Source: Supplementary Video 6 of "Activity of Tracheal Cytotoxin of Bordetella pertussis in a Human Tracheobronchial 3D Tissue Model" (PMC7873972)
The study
The authors grow human airway mucosa models from primary tracheobronchial epithelial cells and fibroblasts on a pig small-intestine scaffold at an air-liquid interface, and test what tracheal cytotoxin (TCT, a cell-wall fragment released by the whooping cough bacterium) and LPS, alone or together, do to them.

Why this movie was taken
It is one of a set of eight films, one before and one after 24 h for each of four treatments (mock, TCT, LPS, TCT plus LPS). By its caption, this model had 3 µM TCT on its apical side for 24 h; the main text once cites Video 6 for LPS, so the treatment is slightly unsure. The tissue is pinned in a dish under medium at 37°C and filmed with a 40× water-immersion objective. Single grey-level view, no fluorescent marker. Recorded for 10 s at 100 frames per second, 640 × 480 pixels; no scale bar or clock.

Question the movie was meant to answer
Where in the field are cilia beating, if anywhere, and what do the tissue surface and any mucus look like after the treatment?

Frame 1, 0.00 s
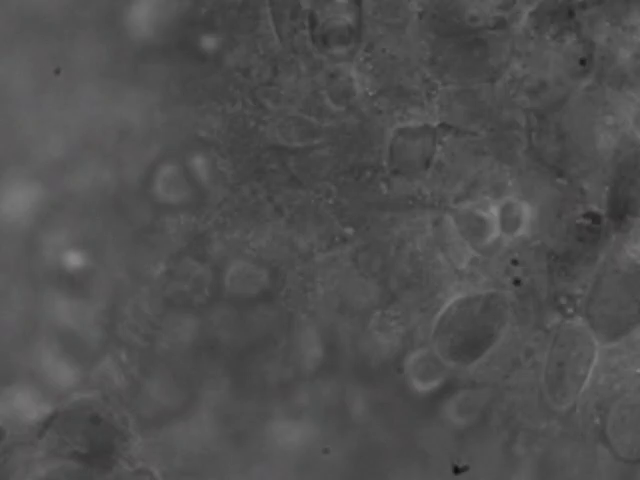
This is a rebuilt human airway lining, in which ciliated, mucus-secreting and basal cells form an epithelium above a fibroblast-populated collagen scaffold. Normally secretory cells release mucus that traps particles, and ciliated cells, each bearing a couple of hundred motile cilia driven by dynein, sweep it along at roughly 10 beats per second or more. Tracheal cytotoxin attacks this partnership: in hamster trachea, with LPS, it makes secretory cells produce nitric oxide, which damages neighbouring ciliated cells until they stop beating and are shed. This model probably received the toxin alone for 24 h, and the film asks which cilia still beat.

The surface now looks uneven and disturbed rather than like a flat, close-packed cell sheet. Smooth, rounded bodies of very different sizes, some paired or pressed together, lie within a finely granular layer; they could be swollen or detaching cells, large membrane blebs, or mucus-filled vacuoles, and unlabelled contrast cannot separate these. The granular material may be mucus with debris, or apical cell surface. Part of the tissue lies out of focus, consistent with an irregular surface. I can't make out a clear ciliary tuft, but a still cannot show beating, and damage cannot be pinned on the toxin without the earlier film and mock control.

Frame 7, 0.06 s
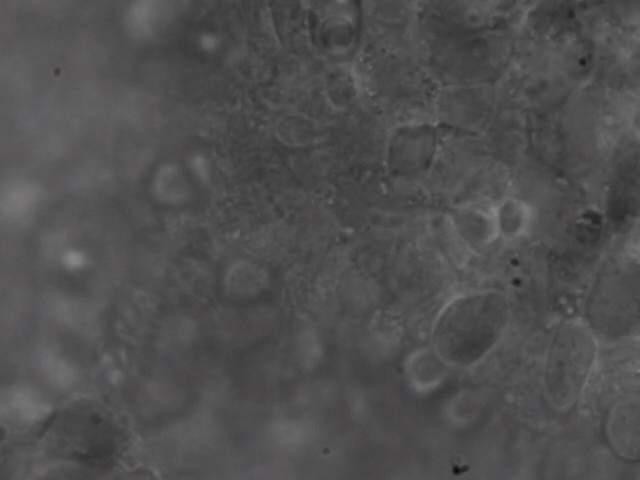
Motile cilia are probably already redrawing the finely granular layer between and beside the cells, while the cell bodies hold still over these 60 ms. The larger ovals, the pressed-together pair and the angular, sharp-edged cell all keep their shape and place, so neither tissue drift nor bulk mucus flow is evident. That is expected of cells, blebs or vacuoles, whose swelling or shedding takes minutes to hours. The sharp dark specks stay fixed too, but they sit at the same places in the study's other films, so they are dirt in the optics and cannot report on mucus.

The granular layer changes most along the border with the out-of-focus region, about four times as much as the blank background and nearly three times as much as the insides of the still cells, so video compression alone does not explain it. Faint detail below the angular cell is replaced as well. Cilia could do this, because at about 10 beats per second this interval covers just over half a beat. Particles jostling in mucus would be another explanation, so beating stays probable rather than shown until the same spots change back and forth.

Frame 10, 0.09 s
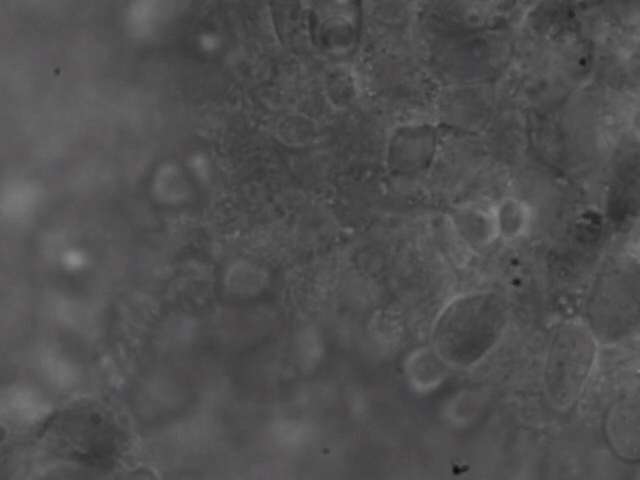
The granular surface along the border with the out-of-focus region changes again, which makes still-beating cilia there more likely. Beside the blurred round body, faint oblique streaks give way to a curved, mottled pattern within about 20 ms, while that body and the small bright granules nearby stay put. Thermal jostling of mucus particles should shift them only a fraction of a micrometre in that time, so it explains a wholesale redraw poorly. Dynein-driven cilia could do it, since the fast effective stroke carries their tips far within that time.

The earlier pattern has not come back beside the round body. Below the angular cell, however, the surface detail of the first instants, lost by 0.06 s, is already starting to return, as expected of cilia nearing the end of one beat. The rounded bodies hold their places, so these cilia are not shifting cells; whether they move mucus cannot be told, because nothing visible here marks it.

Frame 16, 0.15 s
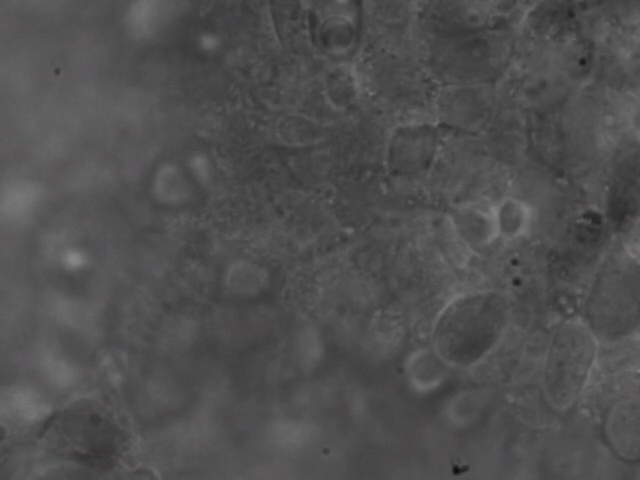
Ciliated cells below the angular cell now complete a visible beat: the surface pattern seen there at 0.06 s is replaced and then restored by about 0.15 s, roughly ten beats per second. A lasting rearrangement of mucus would not restore the same pattern, so cilia passing through successive stroke positions are the better explanation.

Beside the blurred round body, at the out-of-focus border, the curved, mottled pattern is still there at 0.11 s and has largely faded by 0.14 s. The earlier oblique streaks have not returned there, so this patch has not yet shown a full cycle and may be beating more slowly.

The angular cell and its neighbours keep their straight shared borders and positions, and I see no beating over the angular cell itself at this depth. Beating is therefore patchy in this view. Still areas could be secretory cells, or ciliated cells whose cilia are lost, stopped or lie at another depth; this film alone cannot say which.

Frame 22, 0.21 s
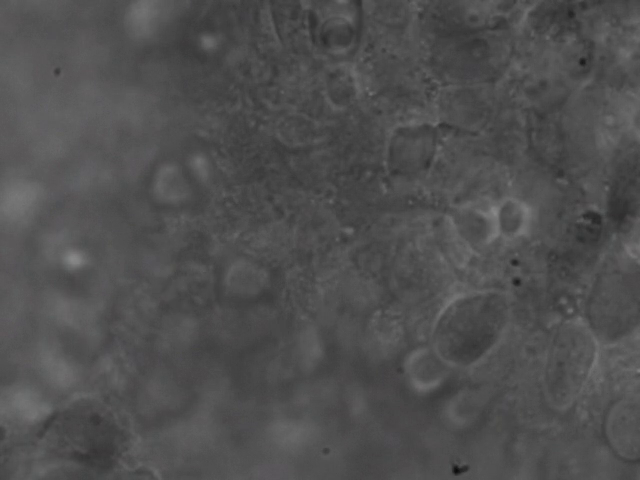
Cilia are beating in several separate places, because surface patterns that vanished now come back at the same spots while the cells beneath stay still. Beside the blurred round body, the oblique streaks seen at 0.06 s return at 0.18 s and the curved, mottled pattern is re-forming by 0.21 s, a cycle of about 0.12 s or eight beats per second. Farther down the out-of-focus slope, near the dark mass, a pair of bright spots seen at 0.06 to 0.08 s had dissolved, reappears at 0.16 to 0.18 s and is diffuse again by 0.20 s, nearer nine or ten per second. Below the angular cell, the pattern keeps returning about ten times per second.

The angular cell and paired bodies keep their places, which argues against whole-tissue movement, and different places repeat at different rates, which video compression would not produce. Dynein-driven strokes are therefore the best explanation. No visible mucus or debris is carried along, but clear mucus would not show.

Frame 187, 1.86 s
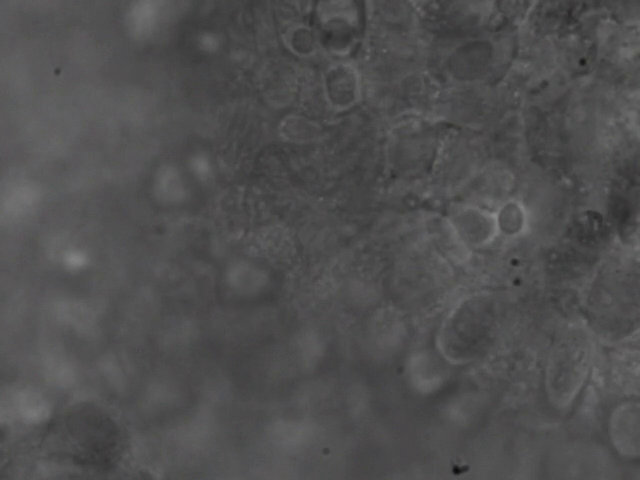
Cilia keep beating in patches over a still epithelium, each patch at its own steady rate. Between the bodies, fine curved and oblique striations keep changing while cell outlines stay fixed. Beside the angular cell, toward the out-of-focus region, they repeat about 6.6 times per second; between that cell and the paired bodies, and beside the small round bodies farther up the tissue, about ten; at the out-of-focus border, about eight. Rates this steady and local fit separate ciliated cells or small groups, and rule out vibration of the whole tissue.

The plane of view has meanwhile moved gradually through the tissue, so most of the change in outlines is not cells remodelling. The large lower oval and its attached round body have softened and the oval's outline has narrowed, while small round bodies farther up the tissue have sharpened. Shrinkage and swelling together in under two seconds are unlikely; a steady shift in focus, or of the pinned tissue in depth, fits better. The paired bodies keep their place, so the cells have hardly slid sideways.

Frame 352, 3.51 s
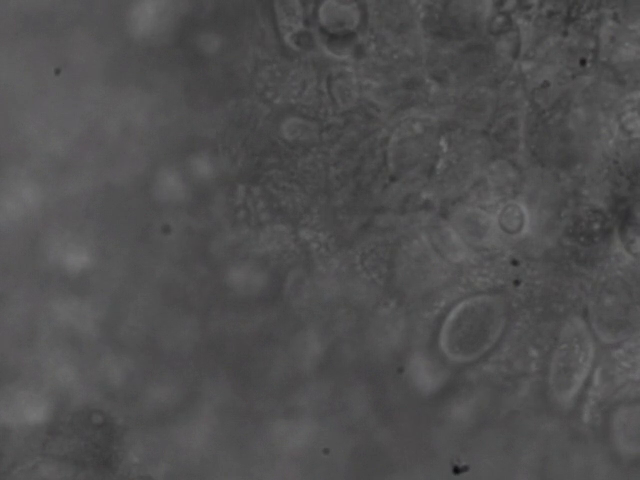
Ciliated cells are still beating here, because fine detail between the cells comes and goes in rhythm while the cell bodies stay still. In the granular strip between the large oval and its elongated neighbour, a small bright spot shows near 3.36 s, fades, and returns in the same place at 3.46 s; the strip as a whole repeats nearly ten times per second. On the elongated cell's other side, grains and fine streaks alternate about nine times per second. Cilia repeating a stroke would do this, whereas drifting mucus would not.

Beyond the in-focus tissue, a small dark particle has come into view and rocks sideways by about half its own width, six to seven times per second. Nearby cilia are probably rocking it rather than carrying it away; mucus transport is not visible.

The large oval has regained a complete, sharp rim while the paired bodies have lost their bright edges. The same gradual change of depth explains both without shrinkage. The elongated neighbour holds fixed internal granules, which favours a cell over an empty bleb, though not its type.

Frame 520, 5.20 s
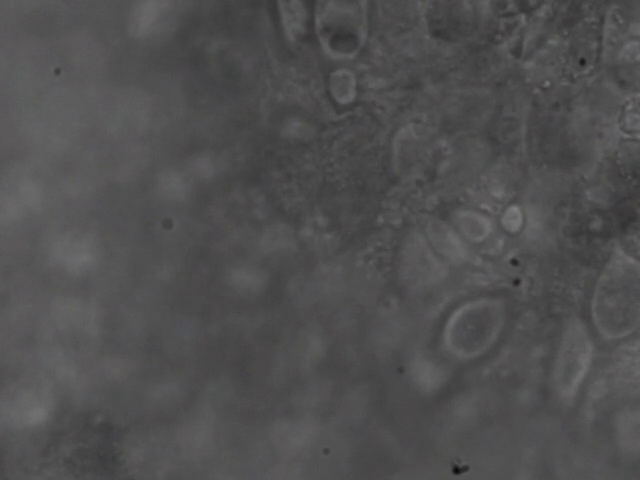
Cilia beat on in several patches, and the small particle beyond the in-focus tissue reports the fluid they drive. It swings sideways, turns near 5.08 and 5.15 s, and heads back by 5.20 s, a cycle of about 0.15 s, while neighbouring cells hold still. Across the film so far its sideways swing repeats about 6.7 times per second and its swing along the other axis about 8.2 times. Ciliated patches on the near border beat at these same two rates, so both probably push on it, which random thermal motion would not do. Its average position has moved less than its own width since 3.51 s, so the fluid oscillates around it with little net transport; perhaps mucus tethers it.

The cells themselves have not visibly been remodelled. The steadily moving plane of view brings a tapered, pear-shaped cell beside the elongated one into sharp view, along with a small oval body beneath the large cup-shaped one, while the elongated cell loses its granular detail. Tapered outlines and internal specks suggest that several of these bodies are whole cells rather than free blebs. I see no cell detaching.

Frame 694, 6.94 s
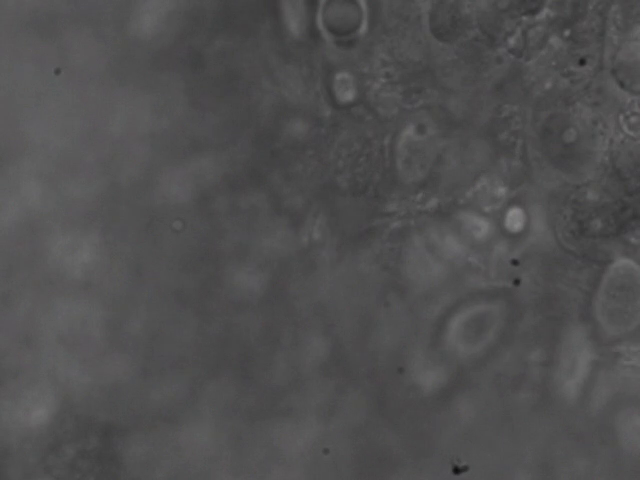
Ciliated cells are clearly beating, and the plane of view now reaches what look like the cilia themselves. Beside the formerly angular cell, whose outline looks rounded at this depth, the surface appears as a patch of fine dots near 6.76 s, shows short oblique streaks by 6.89 s, and is dotted again by 6.94 s. Cilia would look like this: dots when upright and seen end-on, streaks when they lean through a stroke. This patch repeats about 6.6 times per second. A second patch, next to the small oval body, alternates between grains and streaks about ten times per second, and a short bright streak at the out-of-focus border disappears and returns about eight times per second. Neighbouring groups therefore keep different rhythms.

The cell bodies stay still, so their altered outlines reflect depth. The small particle has turned from dark to bright, also a depth effect, and lies no more than about its own width from its 5.20 s position. One possibly tethered particle that is rocked in place cannot show whether mucus is being cleared elsewhere.

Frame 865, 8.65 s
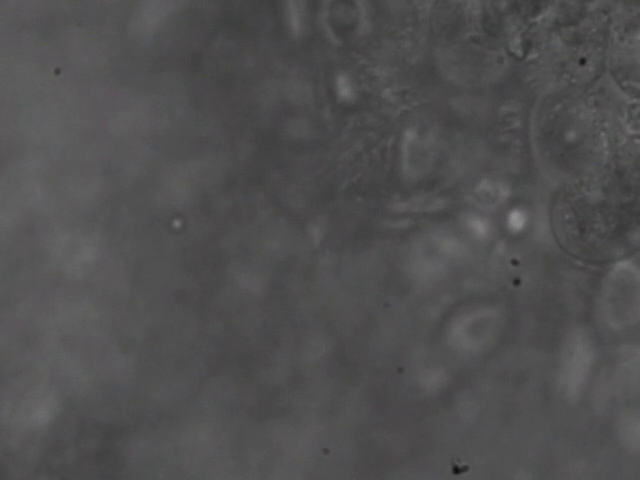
Cilia are still beating in this tissue, and whole cycles can be followed by eye. Beside the formerly angular cell, the patch is dotted until 8.49 s, leans into oblique streaks at 8.52 to 8.57 s and is partly dotted again by 8.65 s, about 6.6 beats per second. Below that cell, the surface turns grainy near 8.49 s and again near 8.57 to 8.60 s, with smooth streaks in between, about ten per second. Neighbouring groups of ciliated cells therefore keep different rhythms, as if each sets its own pace and is only weakly coupled to the next.

The small particle swings out and back in about 0.15 s, the rhythm of the first patch and of another at the tissue border nearer to it, so one or both probably drive the fluid around it. It remains close to where it was at 6.94 s, so this motion carries it nowhere in particular.

Two large, domed cells now show nearly complete rims and granular contents as the plane of view continues to shift, so they probably bulge above their neighbours; their swelling or detachment is not seen.

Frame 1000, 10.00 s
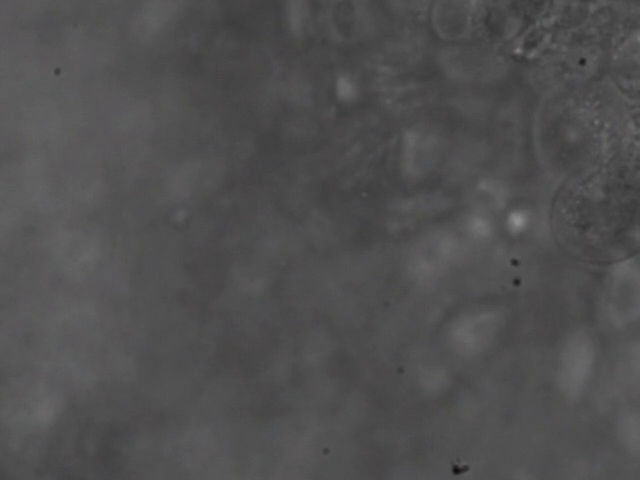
Ciliated cells are clearly still beating as the film ends, in several patches around the formerly angular cell. The cilia below it sharpen at 9.84 to 9.87 s, blur at 9.89 s, sharpen again by 9.97 s and are blurred at 10.00 s, about ten beats per second. The patch near the small bright body alternates between spots and fanned streaks at nearly the same rate. Short marks beside the upper domed cell repeat more slowly, about seven per second, and the oblique patch beside the formerly angular cell about 6.6.

Dynein in these cells therefore still has ATP and can drive regular beating after the probable 24 h of toxin, but this is not shown to be normal. In the study's film of the tissue before toxin, and of the mock tissue after 24 h, most patches beat at about 14 to 15 per second, so these cilia are slow by comparison. One field per film, with no record of temperature in the film, cannot tie that to the toxin.

The small particle is within about its own width of its 8.65 s position, and a second fleck beside the oblique patch probably circles in place. Two such particles cannot show whether clearance has failed.

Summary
In this human airway model, ciliated cells use dynein to bend their cilia and move the fluid and mucus that secretory cells supply. Cilia beat from the start: surface patterns vanish and return within the first 0.2 s, and separate patches then keep steady rhythms of about 6.5 to 10 beats per second for the whole film. The cell bodies between them stay still, so whole-tissue vibration is not the cause.

The cell bodies seem to shrink, brighten and blur, but the view changes at a nearly constant pace throughout. A steady shift in focus explains this better than remodelling. From about 6.8 s the plane reached what look like cilia, whose strokes could be followed at 8.49–8.65 s and 9.82–10.00 s. No cell visibly detached.

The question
Largely answered for location. Beating patches, over roughly two-fifths of the field, lie around the angular cell (which looks rounded later), beside the small bright body, around the paired bodies, between and beside the lower ovals, and along the border of the out-of-focus slope. Deeper in the out-of-focus region stillness does not mean cilia were lost. The surface is uneven, with rounded or domed cells and granular material (0.00, 1.86 and 10.00 s). No moving mucus sheet is visible, though clear mucus could be missed.

Most patches here beat at about 6.5 to 9 per second, with some near ten. The films of this treatment group before toxin and of mock tissue after 24 h have typical patch rates near 14 to 15, and the LPS and combined-treatment films about 8. Slower beating after treatment is therefore likely in these films, but it is not specific to the toxin; one field per film, unrecorded temperature and the slightly unsure label limit the claim. In other human airway cultures, beating averaged about 11 per second in people without chronic obstructive disease and about 8 in those with it (PMC8469815).

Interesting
Neighbouring patches hold different rates for ten seconds: about 6.5, 7, 8, 9 and 10 per second. Two patches near ten also slip slowly in phase. This could mean weak coupling, uneven maturation or local injury, but patchwork rates also appear in the pretreatment and mock films, so patchiness alone is not damage. I am sure of the rates, not the cause. Frequency maps at fixed focus and known temperature, in the same field before and after treatment, would test the slowing.

A small particle rocks from about 2.4 s to the end, about 6.7 times per second along one axis and 8.2 along the other, matching patches on the nearby border, yet drifts little more than its own width. Mucus may tether it, or opposing cilia may drive fluid to and fro with little net flow. The rocking is real; its cause is a guess. Tracking many added beads, with and without a mucus-thinning agent, would separate these.

Large domed, granular cells are sharp at 10.00 s, when many other cell bodies have blurred. They may bulge above their neighbours as mucus-filled or extruding cells, or simply sit on a tilted fold. My confidence is low. Focal stacks with membrane, MUC5AC and cell-death stains would tell.

